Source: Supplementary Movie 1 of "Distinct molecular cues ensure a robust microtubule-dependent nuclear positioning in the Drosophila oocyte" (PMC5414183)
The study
The authors culture dissected Drosophila egg chambers and film living oocytes around stages 6 to 7 of oogenesis, when the nucleus is repositioned. They combine live imaging, laser ablation and genetics to study the forces and molecules that act on the nucleus.

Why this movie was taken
It is an example recording for comparing the shape of the nuclear envelope with the position of the nucleus over time. Fs(2)Ket-GFP (a tagged beta-importin) marks the nuclear envelope; Jupiter-GFP, a microtubule-associated protein, labels the oocyte cytoplasm. Both tags are GFP and appear together in one greyscale panel. No mutation or drug treatment is stated. The printed clock runs from 0 to 70 min; the frame interval is not stated, and some frames are repeats. A scale bar is drawn but its length is not given for this movie. The anterior, posterior, dorsal and ventral sides are not labelled.

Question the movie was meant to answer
How do the outline and the position of the nucleus change over time, and what relation, if any, is there between the two?

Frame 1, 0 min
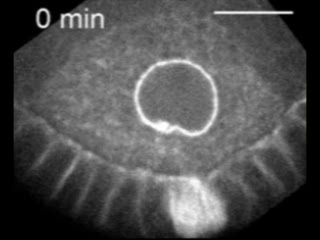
The oocyte is preparing to place its nucleus, a step that sets the dorsal-ventral axis. From earlier work, the nucleus becomes central by stage 6, leaves the centre over about two hours and reaches the anterior margin, where its Gurken signal later instructs the adjacent follicle cells to become dorsal (PMC10814754). Microtubules are required and are thought mainly to push; they grow from centrosomes clustered between the nucleus and the posterior pole, and from the posterior half of the envelope itself (PMC10814754). The movie tests whether envelope deformation tracks displacement.

Here the nucleus is still well inside the cytoplasm, touching no cortex. Fs(2)Ket-GFP traces a continuous envelope that excludes the cytoplasmic Jupiter-GFP texture. The envelope is smoothly rounded except for a shallow inward notch, about 5% of the nuclear diameter deep, facing the columnar follicle cells beside a bright patch. The bright follicle cells there are probably the polar cells, which would make this the posterior side and put the notch where pushing is expected. The patch could be folded envelope, a Fs(2)Ket-GFP-rich body on the envelope, or Jupiter-rich microtubules. A folded envelope alone can look like this: in a companion recording without Jupiter, a similar bright rim lines a posterior dent with centrosomes clustered just outside it. The cytoplasm between the notch and the posterior cortex is roughly a fifth brighter than that elsewhere around the nucleus, which could mean denser microtubules, but no bundle is resolved and glow from the polar cells may add to it. Local compression is plausible but unproven; one frame shows deformation, not yet movement.

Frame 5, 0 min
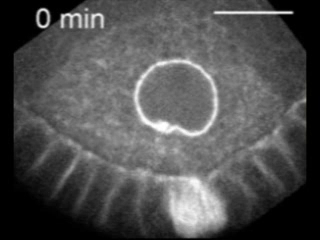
The oocyte has not visibly changed: the clock still reads 0 min, and the nucleus keeps the same place, the same rounded outline and the same notch beside the bright patch on the side facing the probable polar cells. Even the Jupiter-GFP grains in the cytoplasm, which in a living oocyte should shift within minutes, repeat in place, so this is most likely the same time point shown again. The stillness therefore cannot be read as a stalled nucleus or as a stable, load-bearing dent.

What it does give is a starting reference for the question: one indented stretch of Fs(2)Ket-GFP envelope, with the nucleus clear of every cortex. If microtubules are pushing from that side, the notch should persist, deepen or shift as the nucleus moves away from the probable polar cells; a notch that wanders without displacement would weaken that link.

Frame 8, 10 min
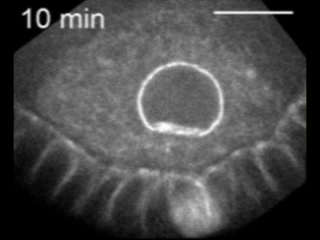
The nucleus has reshaped its posterior-facing side without clearly leaving its place. Over 10 min the narrow notch has given way to a broad, nearly flat face, while the rest of the Fs(2)Ket-GFP envelope stays round and unbroken. The gap to the probable polar cells is about the same, and the slight sideways shift of the nucleus is small beside its diameter.

A flat side on an otherwise round nucleus suggests local force, probably microtubules pressing over a wider area, rather than general loss of volume or tension. The signal along this face is now a thick, uneven band, brightest near the earlier patch. It could be envelope folded or seen obliquely across a shallow dent, or Jupiter-rich microtubules gathered against it.

The follicle cells, including the dimmer probable polar cells, also look different, so a change of focal plane may account for part of the new outline. So far, deformation has changed without matching displacement, which neither establishes nor excludes pushing.

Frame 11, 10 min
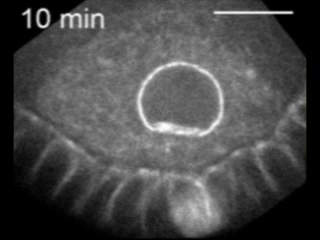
The oocyte shows no new behaviour here: the clock stays at 10 min, and the nucleus, its flattened posterior-facing side and even the Jupiter-GFP grains repeat in place. This is almost certainly the same time point held on screen, so it cannot show that the flat face is stable or that the nucleus has stalled.

The repeat does allow a closer reading of that face. The Fs(2)Ket-GFP band splits in places into an inner and an outer edge with weaker signal between, and is thickest near the earlier bright patch. That favours an envelope bent inward and cut obliquely, with its rim and floor both in view, though Jupiter-rich microtubules lying against it could add to the signal. A small bright GFP spot sits in the cytoplasm between this face and the probable polar cells. It might be a Jupiter-rich microtubule-organising centre, but it could equally be a Fs(2)Ket-GFP body: oocytes in companion recordings that carry no Jupiter contain such bodies in the cytoplasm, and some of them lack the centrosome marker. No microtubules can be seen linking the spot to the nucleus.

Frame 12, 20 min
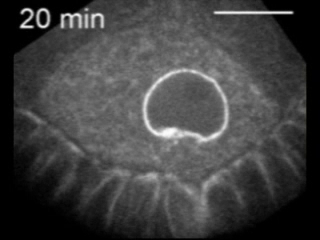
The nucleus is again dented on its posterior-facing side, but it has not moved away from that side. Between the persistent bright patch and a sharp corner, the flat face has become a shallow inward arch about 6% of the nuclear diameter deep, traced mostly by a single thin Fs(2)Ket-GFP line, while the rest of the envelope stays nearly round. The nucleus has shifted by about a tenth of its diameter, sideways and toward the posterior follicle cells. The posterior cortex shifted the same way, so the gap between them is nearly unchanged and the true move within the oocyte is mostly the sideways part, roughly 7%.

A concave face on an otherwise round nucleus fits local pressure from outside, probably from microtubules. That pressure may be resisted by cytoplasmic drag or by pushing from elsewhere, so the envelope yields without net advance away from the dent. Several small bright spots now lie between the patch and the posterior cortex, one close to the envelope. They could be organising centres or Fs(2)Ket-GFP bodies, and tracking from the earlier spot is uncertain. The bright probable polar cell is no longer distinct, so a changed focal plane may contribute to the new outline.

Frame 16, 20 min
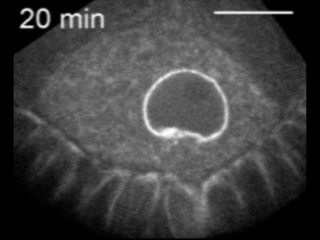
The oocyte shows no new behaviour: the clock stays at 20 min, and the nucleus, its dent and the Jupiter-GFP grains all repeat in place. This is almost certainly the same time point held on screen, so it says nothing about whether the dent is stable.

Looked at again, the envelope bends sharply at the end of the arch away from the bright patch, where a short spur of Fs(2)Ket-GFP signal projects beyond the corner. This is probably the rim of the dent passing out of the focal plane, which would make the dent a three-dimensional hollow, though Jupiter-rich microtubules touching the rim could look similar.

My earlier description of the rest of the envelope as nearly round needs one refinement: it has a slight angle on the side roughly opposite the dent. That could reflect a weaker force there or uneven envelope stiffness, so deformation may not be confined to the posterior-facing side.

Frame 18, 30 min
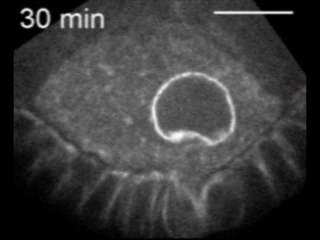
The nucleus has edged sideways while its posterior-facing dent deepened, so shape and position both changed, but not along one line. The Fs(2)Ket-GFP envelope now curves further inward between the bright patch and the corner, from about 6% to 10% of the nuclear diameter, while the nucleus has moved about a tenth of its diameter toward the nearer lateral follicle cells. It has also come very slightly closer to the posterior, whereas a push through the dent alone should have driven it away.

Local pressure probably still indents this face, but the net motion must reflect other forces too, perhaps microtubules pushing from the larger cytoplasmic region on the opposite side or cytoplasmic flow. Distinct bright spots now lie in that region, while those below the patch are no longer clear; whether they are the same spots, and whether they are organising centres or Fs(2)Ket-GFP bodies, is unknown.

The spur at the corner has gone, and hazy envelope signal now lies just inside it. This fits a three-dimensional hollow cut at a different angle, so some apparent deepening could come from rotation or focus.

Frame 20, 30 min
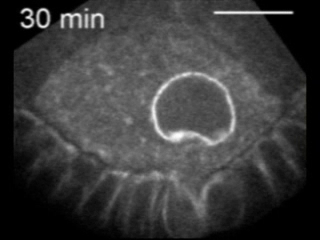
The oocyte shows no new behaviour: the clock stays at 30 min, and the nucleus, its dent and the Jupiter-GFP grains repeat in place. This is almost certainly the held time point again, so it gives no evidence that the dent is stable or that the sideways movement has paused.

The two shoulders of the dent now make a useful comparison. Both carry extra signal on the nuclear side of the envelope, compact and strong at the bright patch but faint and diffuse at the opposite corner. Envelope sloping through the focal plane around a hollow would explain both, with a tighter fold at the patch, though nearby Jupiter-rich microtubules could still add to that brighter signal. The cytoplasm inside the hollow looks as grainy as elsewhere, with no resolved bundle or bright spot pressing on its floor. If microtubules are pushing there, they are probably too sparse or too dynamic to see here.

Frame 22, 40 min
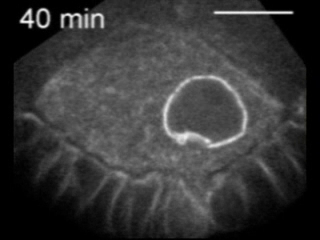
The nucleus has made its clearest advance so far, about a seventh of its diameter in 10 min, continuing toward the nearer lateral side while the oocyte outline and follicle layer shift much less. It now lies closer to the anterolateral margin, with little change in its distance from the posterior.

The dent has barely moved with it, so it has shifted toward the trailing side of the nucleus. That aligns deformation and displacement better than at 30 min and fits microtubules pushing from posterior and behind, though rotation of the nucleus could also reposition the dent.

The dent is narrower but not clearly deeper. At its leading end, two Fs(2)Ket-GFP lines overlap, probably a folded rim, and the adjoining envelope has straightened up to a new corner, so stress may be reaching beyond the hollow. The bright patch now bulges toward the cytoplasm; this revives a Jupiter-rich organising centre as an alternative to folded envelope, but no microtubules are resolved there.

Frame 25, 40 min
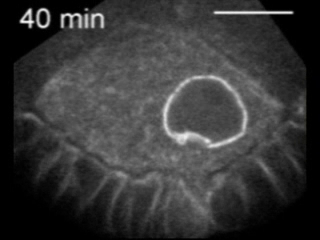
The oocyte shows no new behaviour: the clock stays at 40 min, and the nucleus, its dent and the Jupiter-GFP grains repeat in place. This is almost certainly the held time point, so it cannot show whether the nucleus has paused after its advance.

The repeat does help with the straightened stretch of envelope beyond the dent. It faces the posterolateral follicle cells across a clear band of grainy cytoplasm, and on both this side and the anterior side the nucleus is still separated from the oocyte margin by about a quarter of its diameter. Direct contact with the cortex, at least in this plane, therefore cannot explain the flattening. Forces carried through the cytoplasm, probably by microtubules, could flatten the envelope there, or tension from the neighbouring fold could draw it straight. No Jupiter-GFP bundle spans either gap, so the two cannot be told apart here.

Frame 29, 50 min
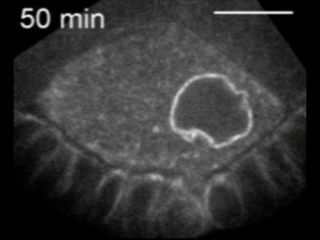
The nucleus is now indented on two sides while it keeps advancing toward the anterolateral margin, at roughly half the previous pace (less than a tenth of its diameter in 10 min). A sharp new notch has formed in its leading side, with hazy Fs(2)Ket-GFP signal just inside it, as expected for a second hollow sloping through the focal plane. Cytoplasm still separates it from the margin, so direct cortical contact is not the cause in this plane. Microtubules pushing back from the anterior could dent it and slow the advance, but a slack envelope buckling, or rotation bringing an existing fold into view, would look similar.

The posterior-facing dent has travelled with the nucleus this time, becoming narrower and steeper. Its bright patch now opens into a small loop continuous with the envelope, which favours a fold over the organising centre I revived at 40 min. Distinct bright spots lie behind the nucleus and below the dent. They could be organising centres that push, or Fs(2)Ket-GFP bodies with no such role; no microtubules are resolved at them. Deformation therefore does not simply mark the trailing side.

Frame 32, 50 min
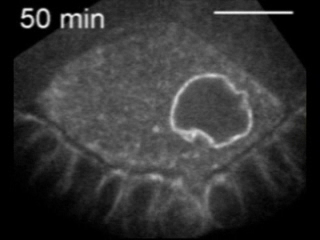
The oocyte shows no new behaviour: the clock stays at 50 min, and the nucleus, both indentations and the Jupiter-GFP grains repeat in place. This is almost certainly the held time point, so it cannot show whether the new leading-side notch is stable or whether the advance has stopped.

The repeat does show that the truly trailing side, facing the large cytoplasmic region, is among the smoothest stretches of Fs(2)Ket-GFP envelope. The brightest cytoplasmic spot lies only about a fifth of a nuclear diameter from its posterior end, yet the envelope opposite is not indented. If that spot is an organising centre rather than a Fs(2)Ket-GFP body, its microtubules may push too weakly or too broadly to dent the envelope, or push outside this plane. A smooth outline therefore does not exclude force, just as a dent does not by itself give the direction of travel.

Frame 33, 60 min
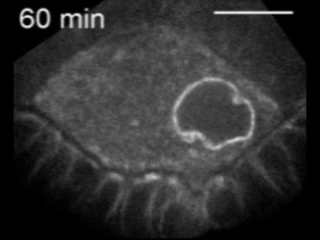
The nucleus has almost stopped advancing, yet its leading-side notch has deepened into a narrow fold, from about 6% to 10% of the nuclear diameter, so shape is now changing with little displacement. It shifted only about 6% of its diameter in the field, roughly half of that shared with the oocyte, and partly toward the posterolateral follicle cells rather than the anterior margin. The Fs(2)Ket-GFP haze seen inside the notch at 50 min has become a compact, bright tip, which supports a real infolding, though a different optical section could exaggerate its depth.

Microtubules growing from the anterior side could push this fold inward and balance those behind, but a slack envelope could also buckle. Slack has some support: since 0 min the section through the nucleus has lost about 15% of its area, while the length of envelope around it has fallen only about 3%. An off-centre section could add to the area loss. The posterior-facing dent and its loop persist, and the stretch facing the posterolateral follicle cells now bows slightly inward behind a sharper corner. Only a thin strip of cytoplasm remains there, so confinement may be starting to contribute.

The trailing side stays smooth. The nearest distinct bright spot behind it is now over half a nuclear diameter away; whether organising centre or Fs(2)Ket-GFP body, if it is the same spot it did not follow the nucleus as a fixed attachment would.

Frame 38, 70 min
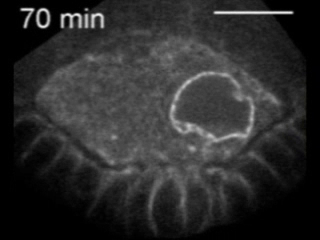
The nucleus has remodelled its posterior-facing envelope with almost no travel relative to the oocyte. It appears slightly more anterior, but the posterior cortex, the anterior margin and the follicle cells shifted by a similar amount, so this is mostly not migration.

The dent has opened into a long slope from the loop to the corner, its Fs(2)Ket-GFP signal doubled and patchy, as expected for folded envelope cut obliquely. Its floor still lies about 9% of the nuclear diameter inside the rounded outline, much as before, so any pressure there may have spread but shows no sign of having ended; the changed follicle-cell outlines also point to a different focal plane. The leading fold persists, a little shallower and with a fainter tip, and the trailing side stays smooth.

The corner nearest the posterolateral cortex now almost reaches it, but the inward-bowed stretch faces a wider wedge of cytoplasm, so confinement alone explains that bow poorly. A bright spot lies in the cytoplasm below the slope. It may be a microtubule organiser or a Fs(2)Ket-GFP body, and no microtubules are visible around it.

Across 70 min, the nucleus made about 70% of its sideways travel between 20 and 50 min, yet its shape changed throughout. In this one plane, at 10 min steps, dents fit shifting local forces or a slackening envelope, and are not simply coupled to displacement.

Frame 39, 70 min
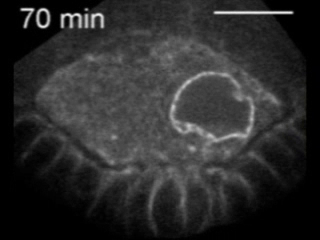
The oocyte shows no new behaviour: the clock stays at 70 min, and the nucleus, its folds and the Jupiter-GFP grains repeat in place. This is almost certainly the held time point, so it cannot show whether the nucleus has settled. Cytoplasm about a fifth of a nuclear diameter wide still separates it from the anterior margin in this plane, so its arrival there is not recorded.

At the corner between the posterior slope and the inward-bowed stretch, a hazy band of signal runs from the envelope toward the posterior cortex. It lies within cytoplasm that is about a fifth brighter on the posterior side of the nucleus than elsewhere around it. It could be Jupiter-GFP on microtubules reaching the nucleus, or simply denser cytoplasm. No filaments are resolved, and the envelope points outward there, so the band gives no sign of a push.

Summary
The mid-stage oocyte must bring its nucleus to the anterior margin, where Gurken signalling later sets the dorsal side. From other work, microtubules are required and mainly push the nucleus, growing from centrosomes behind it and from its own envelope (PMC10814754); no filaments are resolved here.

At 0 min the nucleus lay free in the cytoplasm, round except for a notch facing the probable posterior. That face flattened at 10 min, then hollowed from 20 to 30 min, to about 10% of the nuclear diameter, as the nucleus drifted sideways. The nucleus advanced most between 30 and 40 min, about a seventh of its diameter, and more slowly to 50 min, when a second notch appeared on its leading side. From 60 to 70 min it hardly moved relative to the oocyte, although the leading fold had deepened by 60 min and the posterior face changed again by 70 min. Overall it travelled about half its diameter, almost all sideways toward the anterolateral margin, without visibly reaching it. Its large trailing side stayed smooth.

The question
Partly answered. The nucleus changed from nearly round with one notch (0 min) to angular with folds on two sides (50 to 70 min) as it moved laterally, with about 70% of that travel between 20 and 50 min. Dents and displacement were not simply coupled: the posterior face reshaped with little travel by 20 min, the dent deepened at 30 min while motion was sideways, and the leading side folded while advance slowed. Local pushing from several directions fits this, but so do buckling and rotation. One nucleus, one plane, 10 min steps, changing focus and no resolved microtubules prevent any inference of force or cause. The small bright spots in the cytoplasm cannot be called organising centres, since both tags are GFP and companion recordings without Jupiter show Fs(2)Ket-GFP bodies there.

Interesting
1. The nucleus may roll as it travels. Seen from the nuclear centre, the bright fold turns roughly 20 degrees toward the trailing side over the movie, and between 50 and 70 min the leading notch turns in the same sense, roughly 15 degrees. Off-centre pushing could supply torque. Confidence is low to moderate; bleached marks on the envelope, followed in 3D, would test it.

2. One fold persists. A bright patch, later a small loop, stays on the envelope throughout, while neighbouring stretches reshape. In a companion recording with a centrosome marker, a similar bright dent in Fs(2)Ket-GFP envelope faces a centrosome cluster, so this could be a place of repeated pushing; a weak lamina site is another possibility. I am fairly sure it persists, unsure why; separately coloured lamin, centrosome and microtubule markers, plus microtubule depolymerisation, would help.

3. The envelope may be slackening. By 60 min the nuclear section had lost about 15% of its area while the envelope around it shortened only about 3%, which leaves surplus envelope to fold without extra pushing. In companion recordings of undamaged egg chambers, nurse-cell nuclei, which do not migrate, also become dented and creased over hours in culture. Changing focus could explain part of the area loss here, so confidence is low to moderate; 3D volume measurements and varied medium osmolarity would test it.

